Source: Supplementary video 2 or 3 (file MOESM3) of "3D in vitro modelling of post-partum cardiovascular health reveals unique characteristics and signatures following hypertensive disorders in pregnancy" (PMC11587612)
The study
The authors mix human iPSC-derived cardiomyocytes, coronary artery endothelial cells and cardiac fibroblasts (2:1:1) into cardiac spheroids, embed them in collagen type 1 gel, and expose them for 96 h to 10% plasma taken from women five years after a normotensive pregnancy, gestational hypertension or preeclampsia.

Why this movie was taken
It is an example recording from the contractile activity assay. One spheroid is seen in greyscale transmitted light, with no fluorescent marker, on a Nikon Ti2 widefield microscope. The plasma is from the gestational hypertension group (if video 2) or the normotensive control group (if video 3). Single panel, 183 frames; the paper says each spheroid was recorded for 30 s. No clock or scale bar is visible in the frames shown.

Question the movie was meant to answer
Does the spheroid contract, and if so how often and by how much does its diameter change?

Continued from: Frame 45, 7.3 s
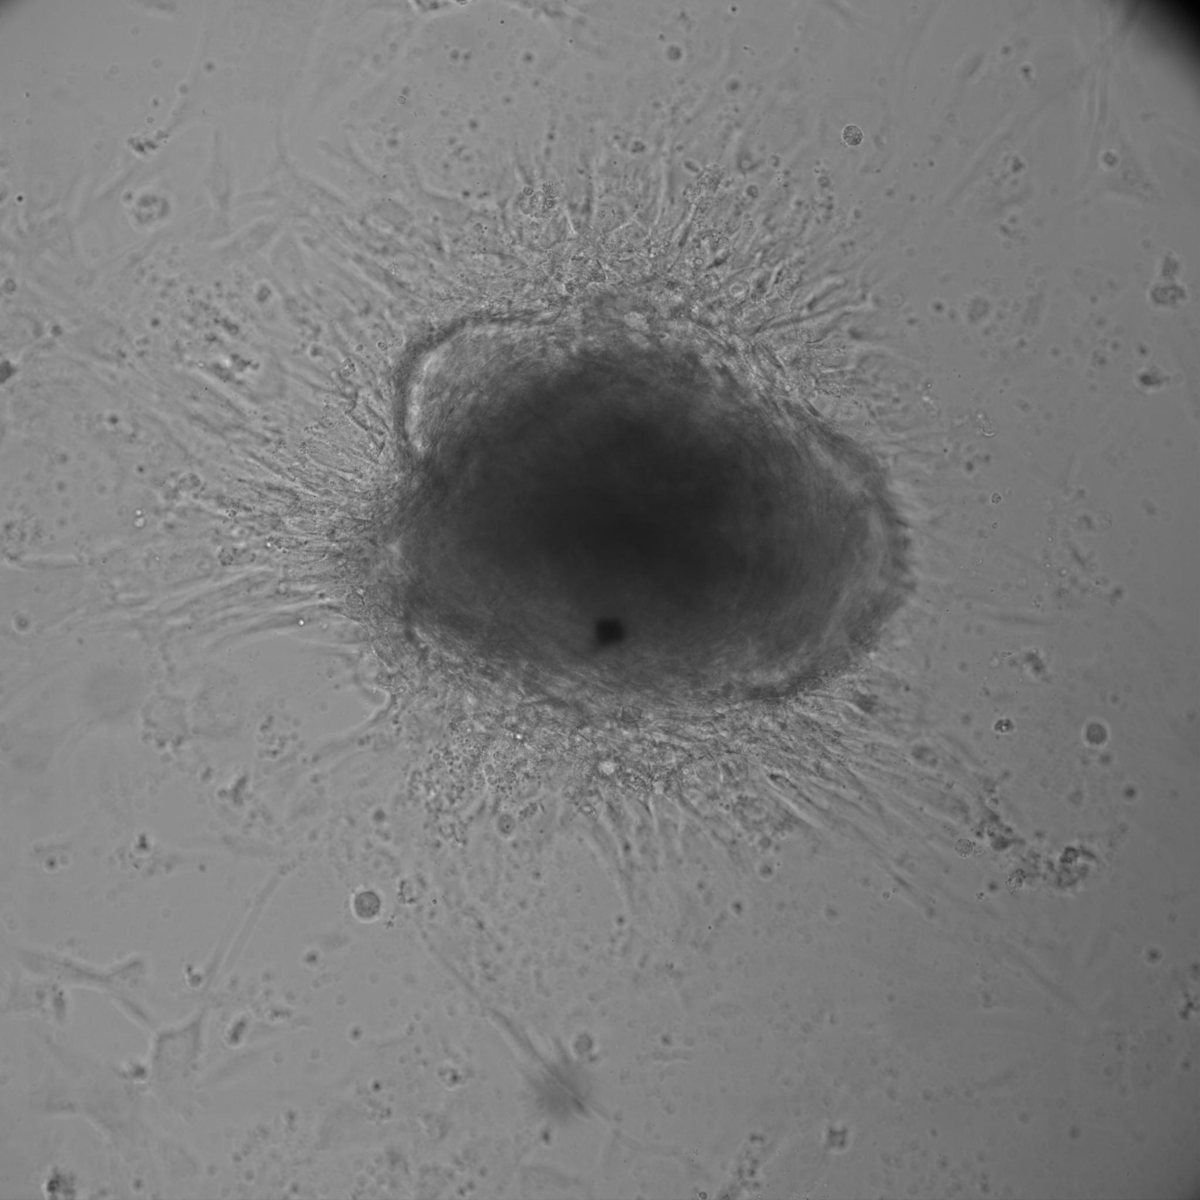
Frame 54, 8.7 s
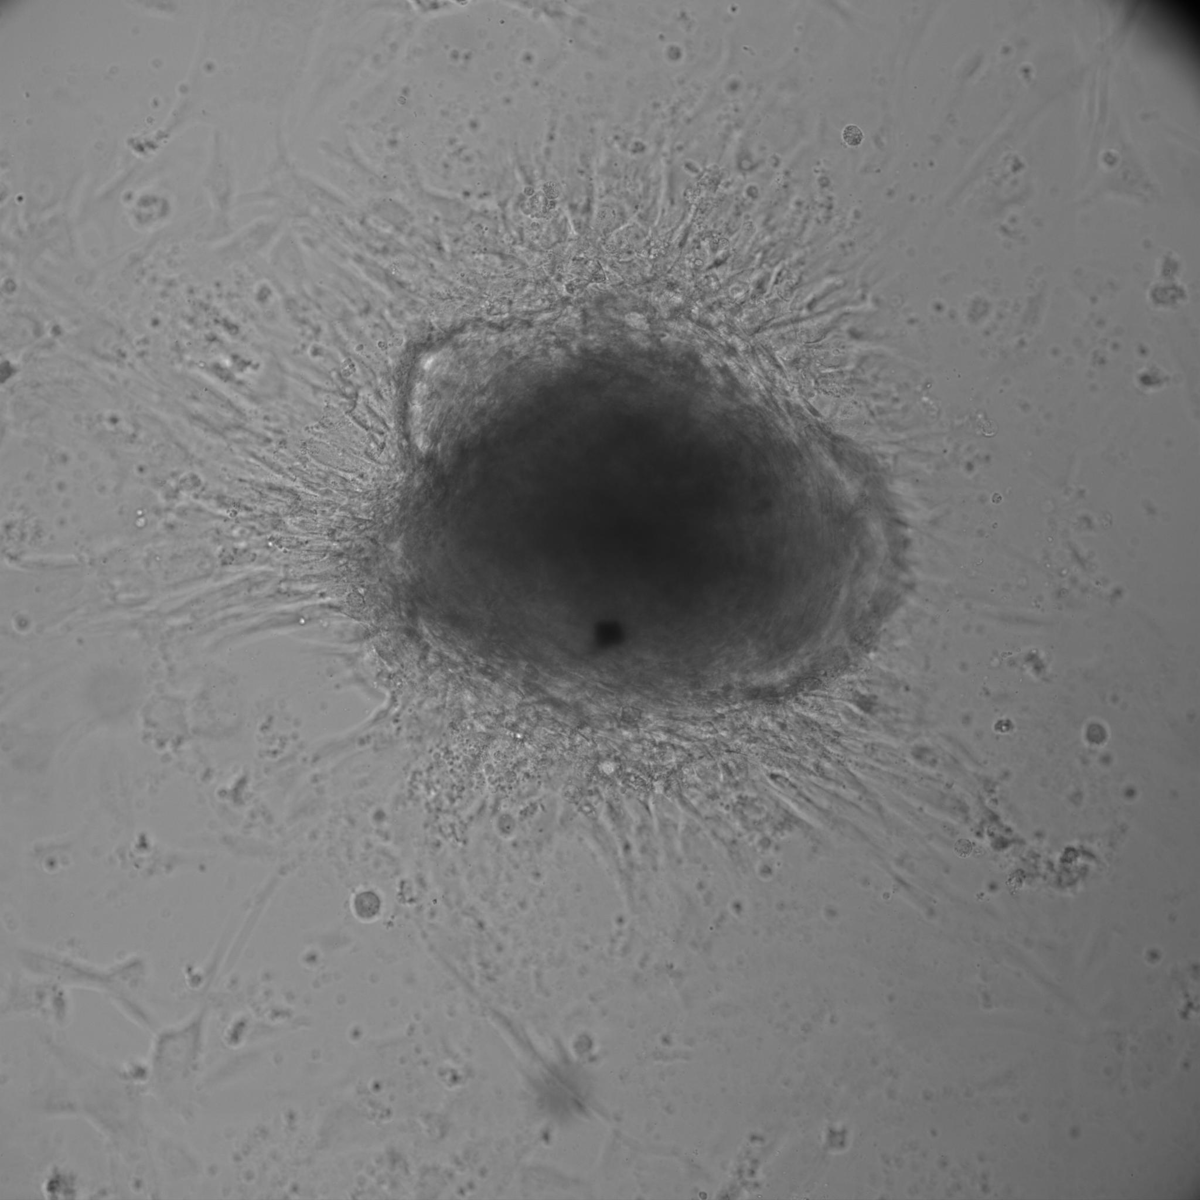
The cardiomyocytes have fired a fourth time. The spheroid stays in diastole from 7.3 to 8.4 s. At 8.6 s the translucent shoulder is already partly deformed, and by 8.7 s it is flattened, the bright fold is at its corner, and the dark inclusion has shifted toward the nearest margin. Tissue just inside the opposite flank also draws inward, while the outer rim there and distant cells barely move.

The interval from the third onset is about 2.4 s, so three successive intervals now lie between 2.3 and 2.6 s, or about 25 beats per minute. This looks like regular spontaneous pacemaking rather than sporadic triggering. The rise is caught midway here, showing that shortening develops over roughly 0.2 to 0.3 s, consistent with rapid calcium release and near-synchronous recruitment of coupled cells. Its repetition in the same place suggests that the same cardiomyocytes, or the same mechanical weak point, shape each twitch.

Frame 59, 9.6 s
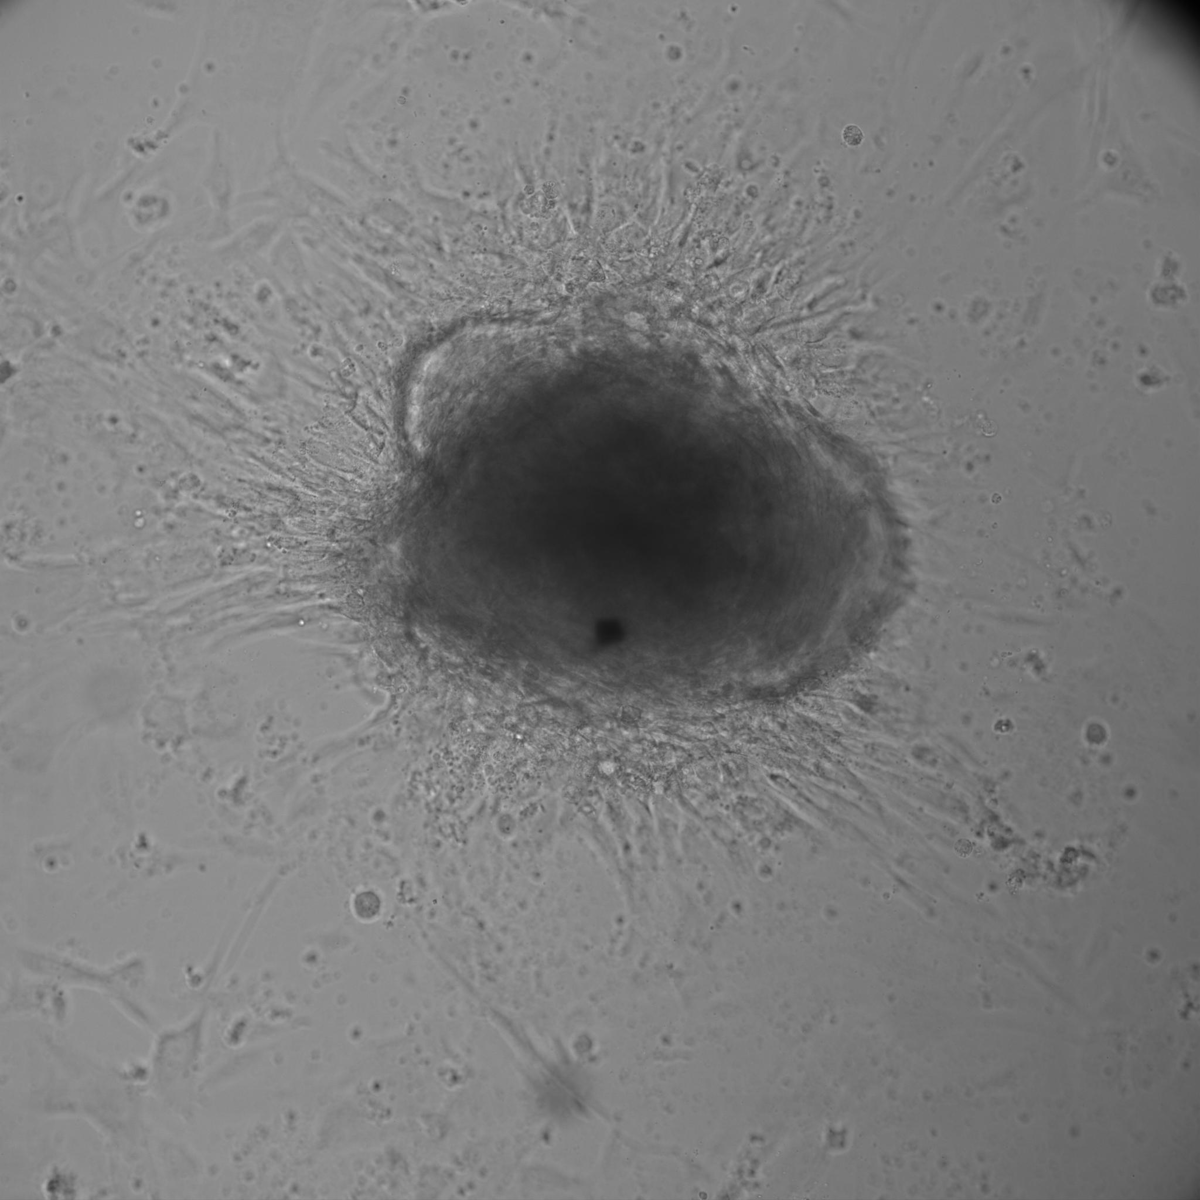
The cardiomyocytes have relaxed from their fourth twitch, and the spheroid is back in diastole. Deformation does not grow after 8.7 s, so the tissue was near peak shortening then. At 8.9 s the translucent shoulder is still partly creased. It rounds out by about 9.1 to 9.2 s, while tissue inside the opposite flank moves outward and the dark inclusion returns toward the core. Little changes from then to 9.6 s.

With onset between 8.4 and 8.6 s, this twitch lasted about 0.7 to 0.8 s, close to the second and somewhat shorter than the first and third. Shortening appeared within about 0.3 s but took longer to reverse, which supports the earlier idea that relaxation is slower, probably paced by calcium removal and crossbridge detachment. Both flanks recover together at this time resolution, as expected of electrically coupled tissue, though passive pulling by the core could look similar. If the rhythm holds, the next beat should begin around 10.8 to 11.1 s.

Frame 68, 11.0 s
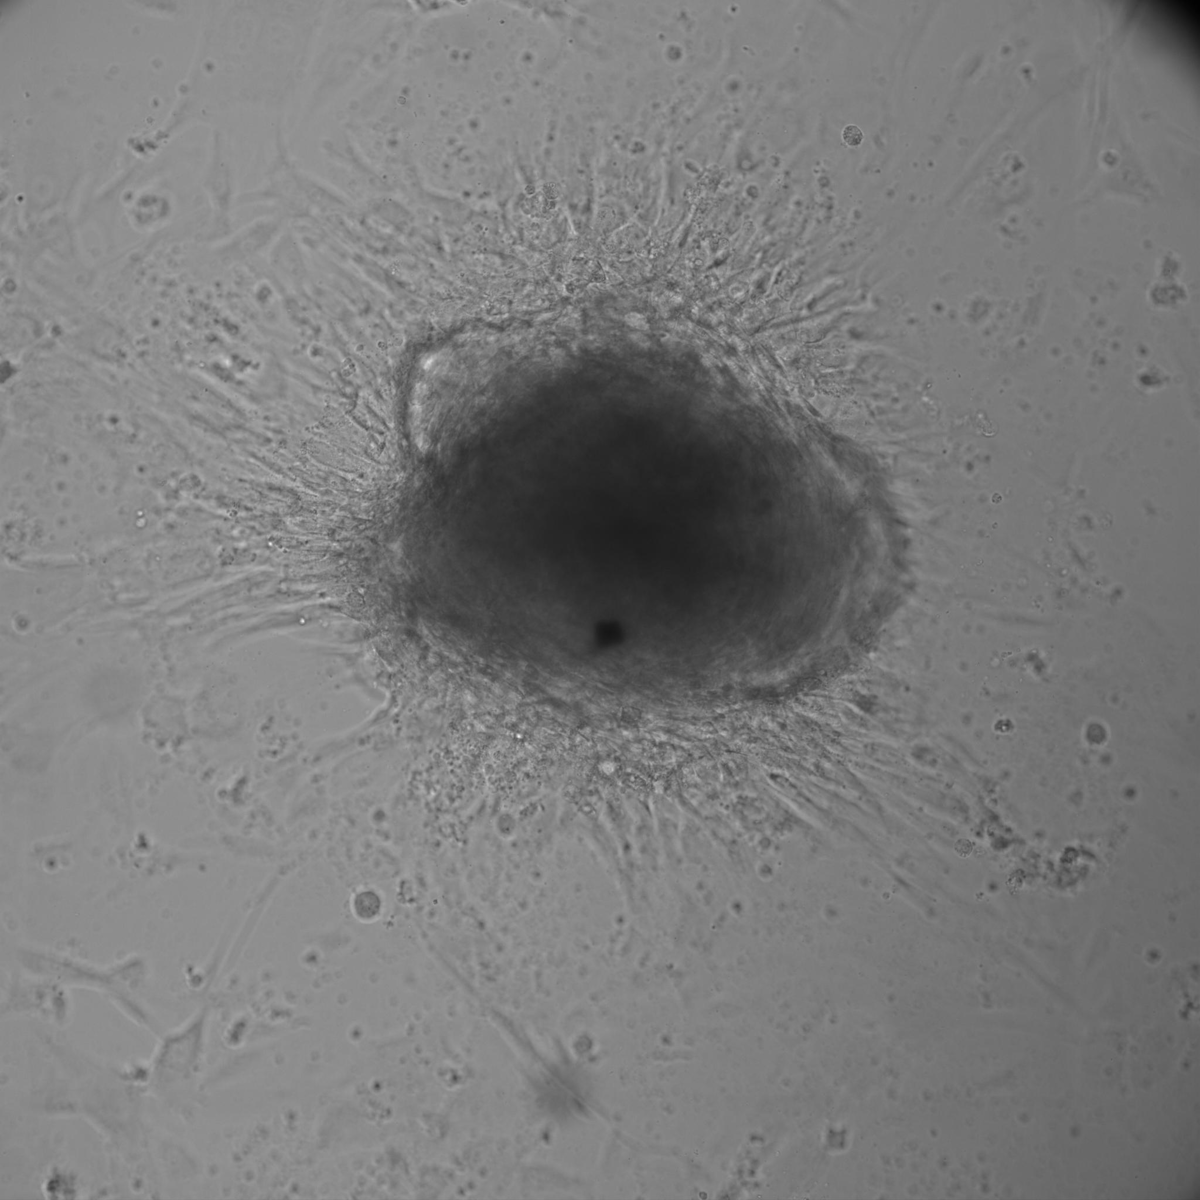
The cardiomyocytes have fired a fifth time, when the rhythm of the earlier beats said they should. The spheroid stays in diastole through 10.9 s. By 11.0 s the translucent shoulder has buckled, the bright fold is back at its corner and the dark inclusion has shifted toward the nearest margin.

The interval from the fourth onset is about 2.4 s. Four intervals now fall between 2.3 and 2.6 s, or about 25 beats per minute, and none shows a missed or extra beat. That fits one dominant pacemaker region whose every impulse spreads through gap junctions and triggers contraction. The slow drift to threshold between beats probably combines pacemaker current with spontaneous calcium release from the sarcoplasmic reticulum; coupled fibroblasts, which form connexin 43 junctions with cardiomyocytes in similar microtissues (PMC7284308), may also load it electrically. The repeated deformation pattern shows that the mechanical response is as reproducible as the timing.

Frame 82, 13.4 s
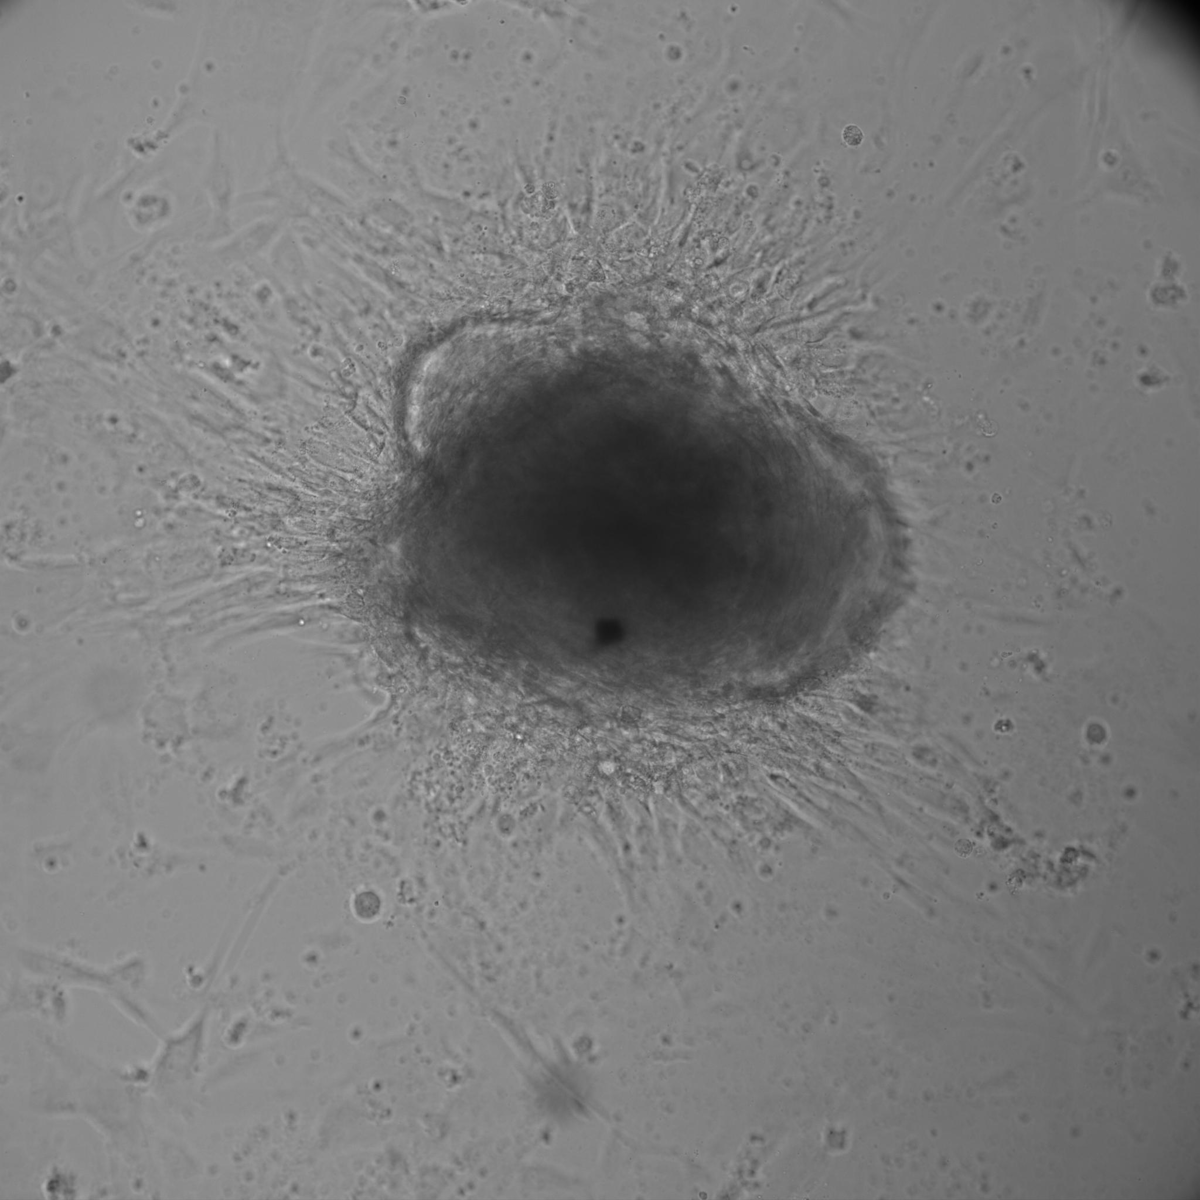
The cardiomyocytes have relaxed from their fifth twitch, and the spheroid is back in diastole. Shortening is still near its peak at 11.2 s. At 11.4 s the translucent shoulder is only partly reopened; by about 11.7 s its rim is smooth and rounded again and the dark inclusion has eased back toward the core. Neither changes noticeably through 13.4 s. This twitch therefore lasted about 0.7 to 0.8 s, like the second and fourth.

Calcium removal and crossbridge detachment are complete enough to restore the same resting shape with more than 1.5 s of quiet left in each cycle, so relaxation does not limit this slow rhythm. What sets the rate is more likely the drift back to threshold. The pause since the fifth onset is now about 2.4 s, equal to a typical interval here, so the next beat is due.

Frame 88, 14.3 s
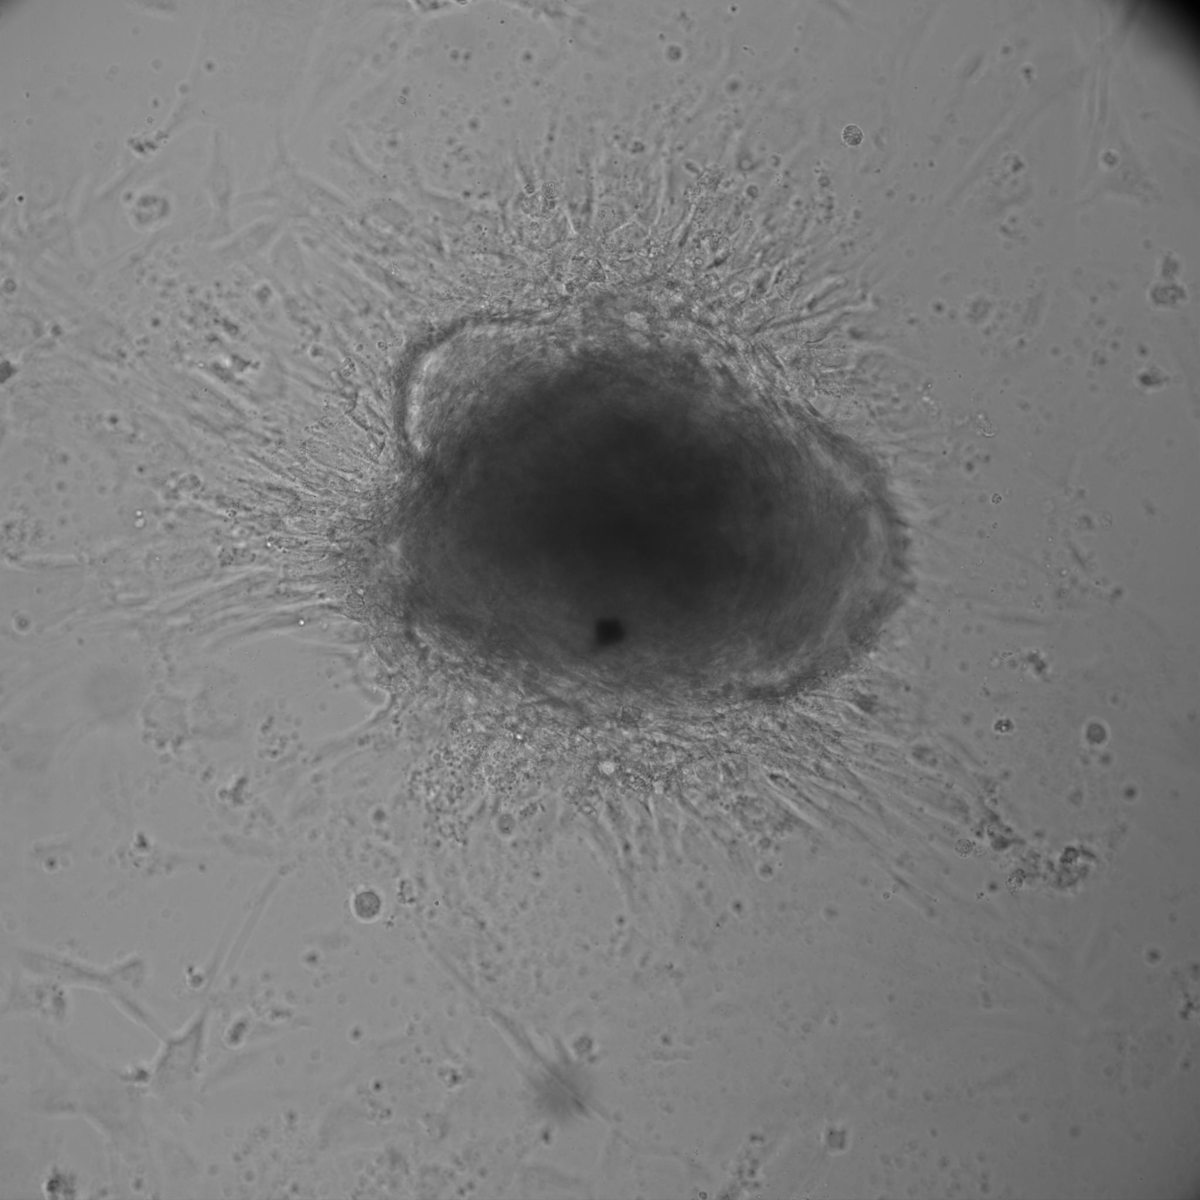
The cardiomyocytes have fired a sixth time and relaxed. The spheroid is at rest at 13.4 s; by 13.5 s the translucent shoulder is buckled, with the bright fold at its corner, and peak deformation holds to about 13.7 s. The shoulder then reopens and the dark inclusion eases back. A small residual deformation lingers at 14.0 to 14.2 s, and the tissue regains its resting shape only at about 14.3 s.

The interval from the fifth onset is about 2.5 s, so the beat came on time and the rhythm continues near 25 per minute. Peak displacement matches the earlier beats. This twitch lasted about 0.9 s, like the first and third and slightly longer than the second, fourth and fifth. The extra time lies late in relaxation, where removal of the last calcium, detachment of remaining crossbridges or viscoelastic recoil of the matrix could all act. The complete return gives no sign of contracture.

